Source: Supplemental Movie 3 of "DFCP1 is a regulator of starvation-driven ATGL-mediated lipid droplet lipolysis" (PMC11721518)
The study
The authors ask what the protein DFCP1 does in lipid droplet (LD) metabolism in cultured human cells, and whether it affects ATGL, the lipase that carries out the first step of triglyceride breakdown.

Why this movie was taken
It is part of a set of fluorescence recovery after photobleaching (FRAP) experiments on ATGL at LDs. Live U2OS cells express GFP-ATGL carrying the D166G mutation, which makes the lipase enzymatically dead (yellow). Left panel: control cells (CTRL). Right panel: DFCP1 CRISPR knockout cells (KO). Both were given 200 µM oleic acid for 20 h to form LDs, starved in EBSS for 4 h (4hS), and incubated with the LD dye LipidTOX Deep Red, which has no evident separate colour here. White boxes mark the photobleached LDs; according to the methods, bleaching was done about 1 min into imaging. Spinning disk confocal, one image every 5 s, printed clock 0 to 900 s. Scale bar 10 µm.

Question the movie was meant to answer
After bleaching, does the mutant ATGL signal in the boxed regions change over time, how much and how fast, and does this differ between control and knockout cells?

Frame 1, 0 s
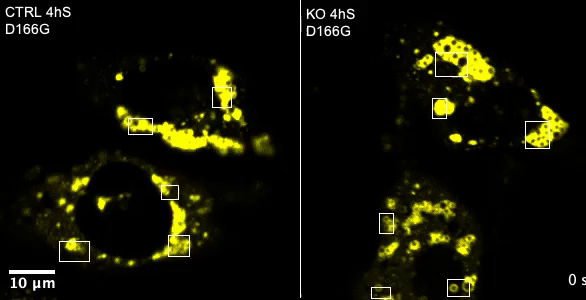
These starved U2OS cells hold oleate-derived triglyceride in lipid droplets, each an oil core wrapped in a phospholipid monolayer. ATGL binds that surface and makes the first cut, releasing a fatty acid and leaving diacylglycerol; in other work, CGI-58 activates it and G0S2 restrains it (PMC3198459). Asp166 belongs to its catalytic dyad, so the D166G mutant's GFP signal reports where the lipase sits and whether it exchanges, without its own catalysis eroding the droplet beneath it. DFCP1 is known to associate with ER and droplets (PMC9881219), so its loss could alter ATGL's binding or supply.

Bleaching has not happened yet, and most boxed droplets carry GFP-ATGL. In both genotypes the lipase is concentrated on droplet clusters. The nucleoplasm is empty, apart from a bright body within the lower control nucleus's outline. Cytosolic haze is weak in the upper cells but clear in the lower ones, most in the lower knockout cell, so the pool able to resupply a droplet probably differs from cell to cell. In the knockout the lipase outlines dark round cores, as expected if it coats surfaces and is excluded from oil. The control clusters show fewer resolvable cores, perhaps because their droplets are smaller or more tightly packed, though four cells cannot settle that.

After bleaching, signal can return only if unbleached ATGL arrives from cytosol, ER or connected surfaces, while bleached molecules leave or mix.

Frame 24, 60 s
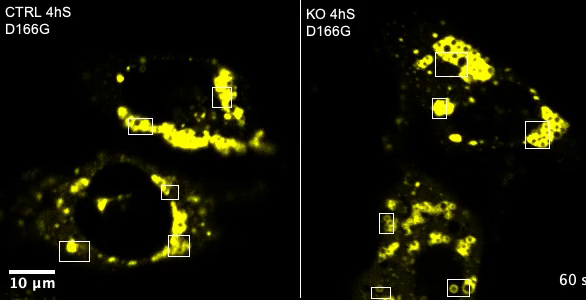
The system is still at its pre-bleach steady state: in both genotypes GFP-ATGL keeps its droplet-bound pattern for the full minute, and no boxed region has gone dark. The large perinuclear clusters hold their shape, and knockout droplets keep their lipase rings around unlabelled oil cores. That stability does not mean the same molecules stay bound, since balanced arrival and departure would look identical; only bleaching can separate the two. It does show that routine imaging costs little fluorescence, although the brightest clusters look saturated and could hide a modest loss.

Small droplets are more mobile. Puncta along the lower nuclear rim of the control cell shift between time points, and the tail of the neighbouring control cell's cluster changes shape and becomes brighter, probably by moving into the focal plane. Cytoskeletal transport or passive jostling could drive this. Such movement matters later, because an unbleached droplet drifting into a box would mimic ATGL exchange.

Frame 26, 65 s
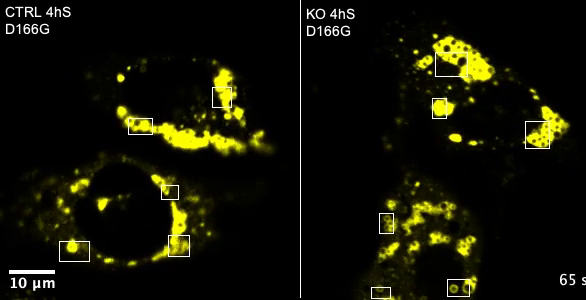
Both genotypes are still at the pre-bleach steady state. GFP-ATGL D166G keeps its droplet-bound pattern in the boxed regions, with no abrupt loss in either control or knockout cells, so bleaching is not yet visible and this interval says nothing about exchange.

Over these 5 s the large perinuclear clusters in both genotypes hold their outlines, and individual oil cores within them stay in place. The droplets there are probably packed together or tethered, which makes them better FRAP targets than free droplets. Around the lower control nucleus, the faint peripheral puncta change only slightly, no more than expected from jostling or small focal shifts. This frame therefore serves as a late baseline: a sharp drop confined to the boxes after this point would mark the bleach, whereas droplet movement over a few seconds should contribute little to it.

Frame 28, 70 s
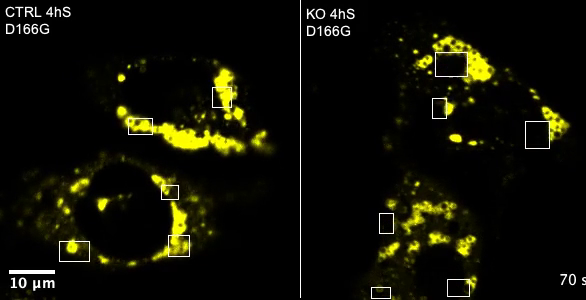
The knockout cells are now being bleached, while the control cells keep their pre-bleach pattern, so recovery must be timed from a separate zero in each genotype. In the boxed knockout droplets, the GFP on the lipase has been destroyed, and both the rings and the dense coats there go dark. The droplets and their ATGL are presumably still in place, occupied by molecules that no longer fluoresce.

Clusters that straddle the boxes keep bright lipase around their oil cores just outside, but they are not untouched. Along the margin of the largest cluster the coats within about 2 µm of the box lose a quarter to two fifths of their signal, and the cytosolic haze near the boxes of the lower knockout cell falls by nearly a third. Stray bleaching light could do this, or mobile lipase passing through the bleached region while the laser is on. The brightest parts are saturated and could hide similar losses. The bright remainders still leave a nearby source of lipase for any recovery.

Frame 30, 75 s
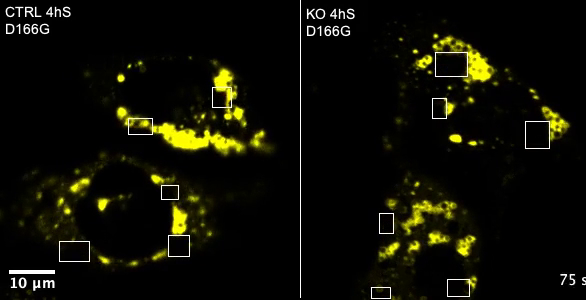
The control cells have now been bleached, about 5 s after bleaching began in the knockout. In the lower control cell, the boxed droplets lose essentially all visible GFP-ATGL, while the lipase on the rest of the same cluster stays bright right up to the box edge, so unbleached ATGL has not visibly spread across that boundary within seconds.

In the upper control cell the loss is only partial: its two boxed regions keep roughly two fifths of their lipase signal, in structures that were there before. Incomplete bleaching, from droplet movement or an offset bleach area, explains this better than recovery within one interval.

The knockout boxes are still getting darker, so bleaching there continues rather than recovery starting. The upper margin of the largest knockout cluster, outside its box, has now lost nearly half its signal, and haze in the lower knockout cell has also fallen further. The unbleached lipase available to refill these droplets is therefore being reduced too, an asymmetry with the control that any comparison of genotypes must take into account.

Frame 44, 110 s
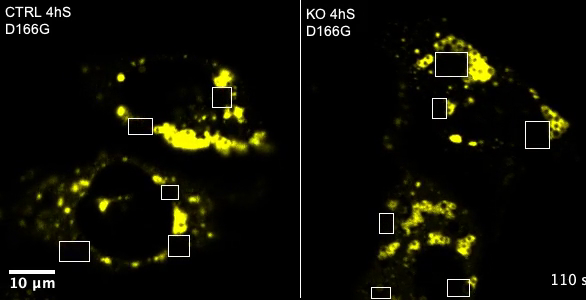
The upper control cell loses its remaining boxed GFP-ATGL between 105 and 110 s. The lipase there stayed steady from 75 s, then vanished in one 5 s step, and the faint residue in the lower control boxes drops in the same step. All five control regions have therefore been bleached a second time, and the control recovery clock starts here.

In the knockout, bleaching ended at about 80 s. By then the margin of the largest cluster outside its box had lost about 60% of its signal, and it has held steady since. Continuing exchange should have dimmed that margin further and lit the box, so light spilling past the box is the likelier cause. Haze in the lower knockout cell also fell during bleaching, by about half near the boxes and a quarter farther away, so its supply of fluorescent lipase is reduced; the control cells lost much less.

About 30 s after the last knockout bleach, little ATGL has returned there. Most droplet-bound lipase exchanges slowly on this timescale, or little free ATGL is available, and no genotype comparison is possible yet.

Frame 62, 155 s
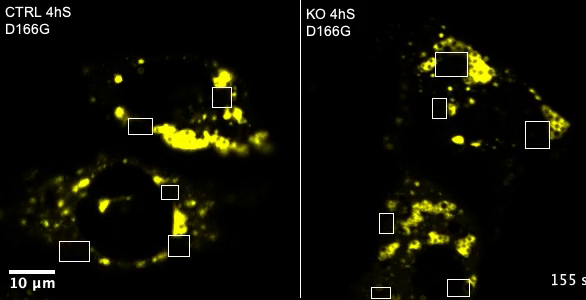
ATGL shows almost no return to the bleached droplets in either genotype. About 75 s after the last bleach in the knockout and 45 s in the control cells, the boxed coats have regained at most a few percent of their displayed signal and remain dark beside bright coats. If most of the bound lipase turned over within tens of seconds with ample supply, those droplets should be regaining much more by now, so the bulk of it probably stays put for minutes, or too little free ATGL is available to replace it. The bleach edges also stay sharp, which weakens the idea of slow mixing between touching droplets. DFCP1's effect remains unresolved.

The droplets themselves are not frozen. Small ones in the lower control cell's cytoplasm shift, blur and regroup, probably by jostling or moving through focus, while the large clusters keep their layout. None visibly carries unbleached lipase into a box.

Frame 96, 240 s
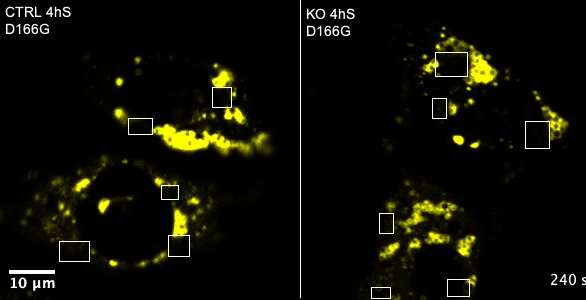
Most of the ATGL on these droplets still does not exchange, now about 160 s after the last bleach in the knockout and 130 s in the control cells. The boxed droplets of both genotypes remain essentially dark; their coats have regained only about 1–8% of the displayed pre-bleach signal, with the two genotypes overlapping. Because D166G cannot cut, its own catalysis is not needed for this persistence; substrate-like binding or a scarce free pool could explain it.

The upper rim of the largest knockout cluster and the edge of the peripheral one are slightly dimmer, but the main body of the largest cluster is a little brighter and the total knockout signal is unchanged. Fading from imaging would dim everything, so small focal or positional shifts are likelier, and fading is not hiding a substantial recovery.

Small droplets along the lower control nucleus keep shifting, some close to a box, but none clearly delivers lipase into it. No DFCP1-dependent difference is visible yet.

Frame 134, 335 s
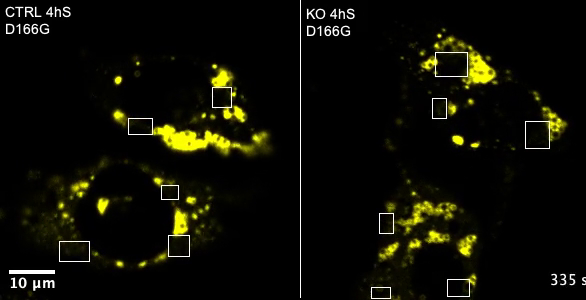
ATGL on the bleached droplets is still mostly not being replaced, about 255 s after the last bleach in the knockout and 225 s in the control cells. Signal in the boxes has nevertheless risen slowly in both genotypes, to about 2–9% of the displayed pre-bleach level in control and 3–11% in the knockout, and no bright coat or ring has re-formed around an oil core. The gradual rise suggests that a little lipase is arriving, although cytosolic and out-of-focus signal could contribute, and the overlap between genotypes shows no DFCP1 effect.

Total signal outside the boxes is stable, so fading does not hide a substantial recovery.

Small control droplets keep rearranging: within about 15 s, a clump left of the lower nucleus loosens into separate puncta, probably through jostling or focus, without visibly refilling the boxes.

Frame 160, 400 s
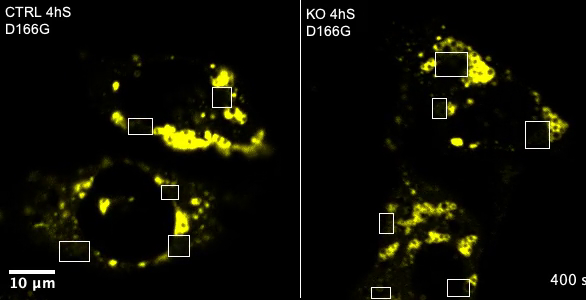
Droplet-bound ATGL still shows little replacement, now about 320 s after the last bleach in the knockout and 290 s in the control cells. The boxed coats have regained about 3–10% of their displayed signal in control and 4–14% in the knockout, without clear coats around oil cores, while neighbouring coats stay bright. Over about five minutes with abundant fluorescent lipase next door, this favours a largely immobile pool or a scarce supply of free ATGL. Loss of DFCP1 has not released it in bulk.

The droplets move far more readily than their lipase exchanges. In the upper control cell, an isolated droplet stays put until about 365 s, travels about 3 µm toward the droplet below by 390 s, then reverses more than half of that distance within 10 s. Such a reversal suggests microtubule motors or an elastic tether, though passive jostling remains possible. It keeps its bright ATGL coat but does not enter a box.

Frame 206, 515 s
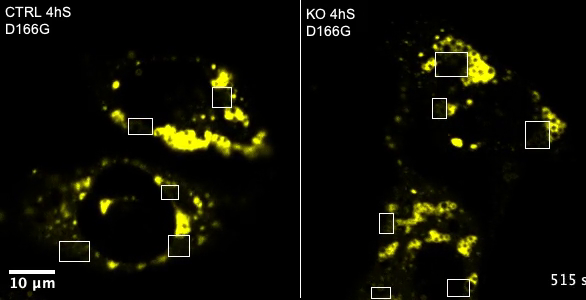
ATGL on the bleached droplets remains largely unreplaced, now about 435 s after the last bleach in the knockout and 405 s in the control cells. If most of it exchanged with a half-time near five minutes and supply were ample, these droplets should have regained over half their signal. Instead, boxed coats hold only about 5–12% of their displayed pre-bleach signal in control and 3–17% in the knockout, so the genotypes still overlap. In the peripheral box of the upper knockout cell this weak signal now outlines small dark cores and exceeds the cell's very faint haze, so some lipase has probably returned to droplet surfaces.

Droplet positions change more than lipase occupancy. In the lower control cell, a compact group beside the nucleus stretches and regroups, while the upper cell's large cluster keeps its layout and shows its oil cores more clearly, probably through small focal shifts. No brightly coated droplet clearly settles inside a box.

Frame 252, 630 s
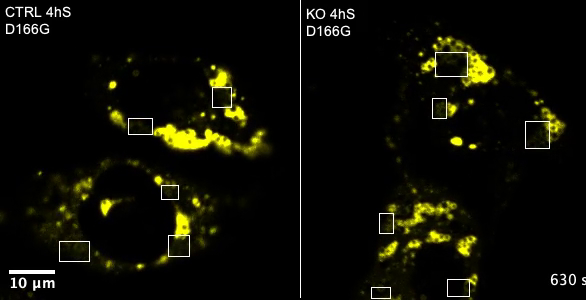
Droplet-bound ATGL remains mostly unreplaced about 550 s after the last bleach in the knockout and 520 s in the control cells, but the slow return continues. Since 515 s the boxed signal has grown by about a third to a half in the lower control cell's perinuclear boxes and in the lower knockout cell's upper box, and less elsewhere. Boxed coats now hold about 5–17% of their displayed signal in control and 5–25% in the knockout. In the upper knockout cell the signal forms a weak honeycomb, as expected for lipase on droplet surfaces, but no bright rings have re-formed. The spread within each genotype is as large as any difference between them.

Beside the lower control nucleus, one cluster still ends abruptly at the box edge, with the same dark oil core visible just outside. The droplets have therefore neither shuffled far across that border nor visibly pooled their coats by fusion, and ATGL probably stays on its own monolayer.

Smaller droplets in that cell's cytoplasm keep shifting and blurring while nearby clusters remain sharp. This suggests local movement through focus rather than loss of lipase, and none clearly refills a box.

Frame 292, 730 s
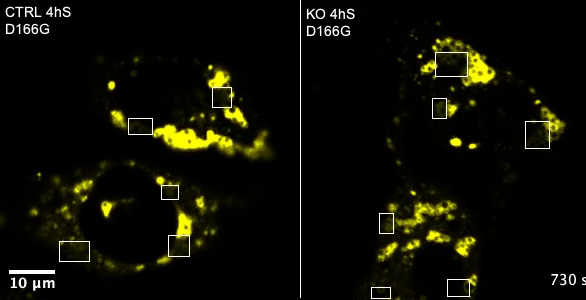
ATGL on the bleached droplets is still largely unreplaced about 650 s after the last bleach in the knockout and 620 s in the control cells. The boxed signal rises further in the lower knockout cell's upper box, to about 30% of its displayed pre-bleach level, and only slightly elsewhere, where it is roughly 5–16%. In the upper knockout cell it surrounds small dark cores, which favours lipase on droplet surfaces over cytosolic haze, but it remains far below the neighbouring coats. A small exchanging fraction beside a large, stably bound one would fit, as would very slow supply.

Droplet movement now makes a small contribution of its own. A small coated droplet near the upper knockout cell's peripheral cluster drifts from just outside the box onto its edge, and in the lower control cell a bright droplet dips across the border of the box left of the nucleus and then withdraws. Each adds a discrete spot rather than the diffuse return seen on the bleached droplets.

The upper control cell's droplets rearrange modestly: the group below its right-hand box becomes narrower and more elongated.

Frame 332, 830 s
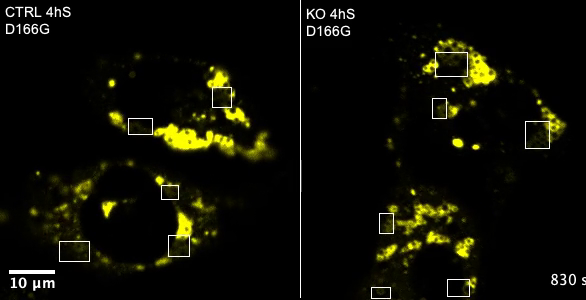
Droplet-bound ATGL is still mostly unreplaced about 750 s after the last bleach in the knockout and 720 s in the control cells. In the upper knockout cell, the box beside the peripheral cluster shows a clearer honeycomb of faint lipase around dark oil cores. This is not unique to the knockout: in the box left of the lower control nucleus, a faint ring now surrounds a dark core. ATGL therefore appears to return to droplet surfaces in both genotypes, to about 5–20% of the displayed pre-bleach signal in control and 10–35% in the knockout. No bright front spreads in from the neighbouring coats, so slow delivery through cytosol or ER seems likelier than transfer between touching droplets.

A few coated droplets add to the boxed signal. The small one at the edge of the peripheral knockout box now lies inside its upper part, away from the bleached cluster, and brighter puncta appear in the small box of the same cell. In the lower control cell, a droplet moves up to the edge of a perinuclear box without clearly entering, while the adjacent cluster keeps its sharp oil core.

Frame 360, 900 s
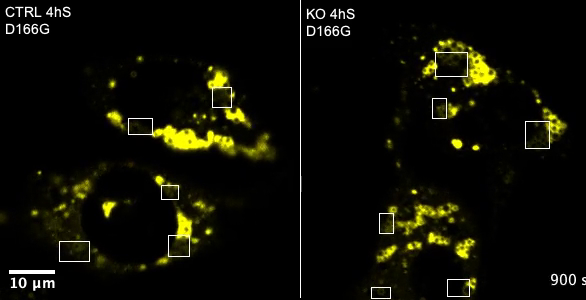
Most droplet-bound ATGL remains unreplaced at the end of the movie, about 820 s after the last bleach in the knockout and 790 s in the control cells. The boxed coats hold about 6–22% of their displayed pre-bleach signal in control and 10–32% in the knockout, where only the lower cell's upper box exceeds about 13%. The signal has hardly changed since 830 s in the knockout and has risen slightly in some control boxes. A small exchanging or very slowly supplied fraction beside a long-lived bound pool fits both genotypes. The ranges overlap, so loss of DFCP1 does not consistently free the dead enzyme; wild-type ATGL could behave differently because D166G may linger on its substrate.

Droplets still move. Right of the lower control nucleus, two coated droplets draw together at about 840 s, form one elongated spot by 850 s and look round by the end. Clustering or overlap in depth is likelier than fusion, which these images cannot establish, and neither droplet enters a box.

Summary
Starved U2OS cells hold triglyceride in lipid droplets, where ATGL binds the surface monolayer and makes the first cut. Catalytically dead GFP-ATGL D166G coats these droplets in both genotypes, as rings around oil cores that are clearest in the knockout. Bleaching ran from about 70 to 80 s in the knockout; the control was bleached at 75 s and again at 110 s, when all five boxes dropped. Knockout bleaching also dimmed coats and cytosolic haze outside the boxes, reducing the supply for recovery. Signal then returned slowly and almost continuously in both genotypes. It was a few percent at 240 s and formed a faint honeycomb around dark cores in the knockout from about 515 s, with a faint ring in one control box after about 770 s. No front spread in from adjacent coats. Most ATGL therefore probably stays on its own droplet for more than ten minutes, with replacement limited by slow release, scarce free lipase, or both. A few small droplets drifted to or into boxes late on, adding discrete spots.

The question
Yes, the mutant signal changes, but little and slowly. Counted from the last bleach (80 s knockout, 110 s control), boxed coats regained about 1–8% of their displayed signal by 240 s, 5–25% by 630 s and, at 900 s, 6–22% in control against 10–13% in four knockout boxes and 32% in a fifth. Half recovery was not reached. The genotypes overlap and boxes within one cell type differ more than the genotypes do, so the movie shows no consistent DFCP1 effect on D166G. By contrast, in the companion movie of active ATGL in starved cells (Supplemental Movie 2), the knockout cell's boxes regained about 6–24% within about 85 s, while the control boxes regained about 1% after about 75 s; in this movie, knockout boxes had at most about 4% at a similar delay. This suggests that the faster exchange in the knockout needs a working active site, but the companion movie shows one cell per panel. Here, saturation makes the percentages for the brightest clusters overestimates, and the staggered, unequal bleaching calls for normalised curves from many cells.

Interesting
1. A bright ATGL-positive body with a thin extension lies within the lower control nucleus's outline throughout. Oleate-treated U2OS cells are known to form nuclear droplets, some associated with nuclear membrane infoldings (PMC7266991), so it could be one, or cytoplasmic droplets in an invagination. Its presence is clear, its location uncertain. Z-stacks with lamin and LipidTOX staining would decide.

2. Cluster edges stay sharp at the bleach border for about 13 minutes, so packed droplets probably keep separate monolayers without sharing much ATGL. I am fairly confident there is no large-scale mixing. The dimming outside the knockout boxes stopped when bleaching stopped, which fits stray light. Bleaching half of one large droplet, compared with one whole droplet in a cluster, would separate diffusion along a monolayer from transfer between droplets; a freely diffusing monolayer marker would be a useful control.

3. Knockout clusters show larger, better-resolved oil cores than control clusters from 0 s. Earlier work on DFCP1 depletion instead reported smaller droplets, or unchanged sizes with more droplets (PMC9881219), so confidence is low: cell choice, focus, ATGL expression or the dead lipase itself could explain it. Blinded droplet sizing in three dimensions across many cells, with and without GFP-ATGL and with DFCP1 re-expression, would test it.

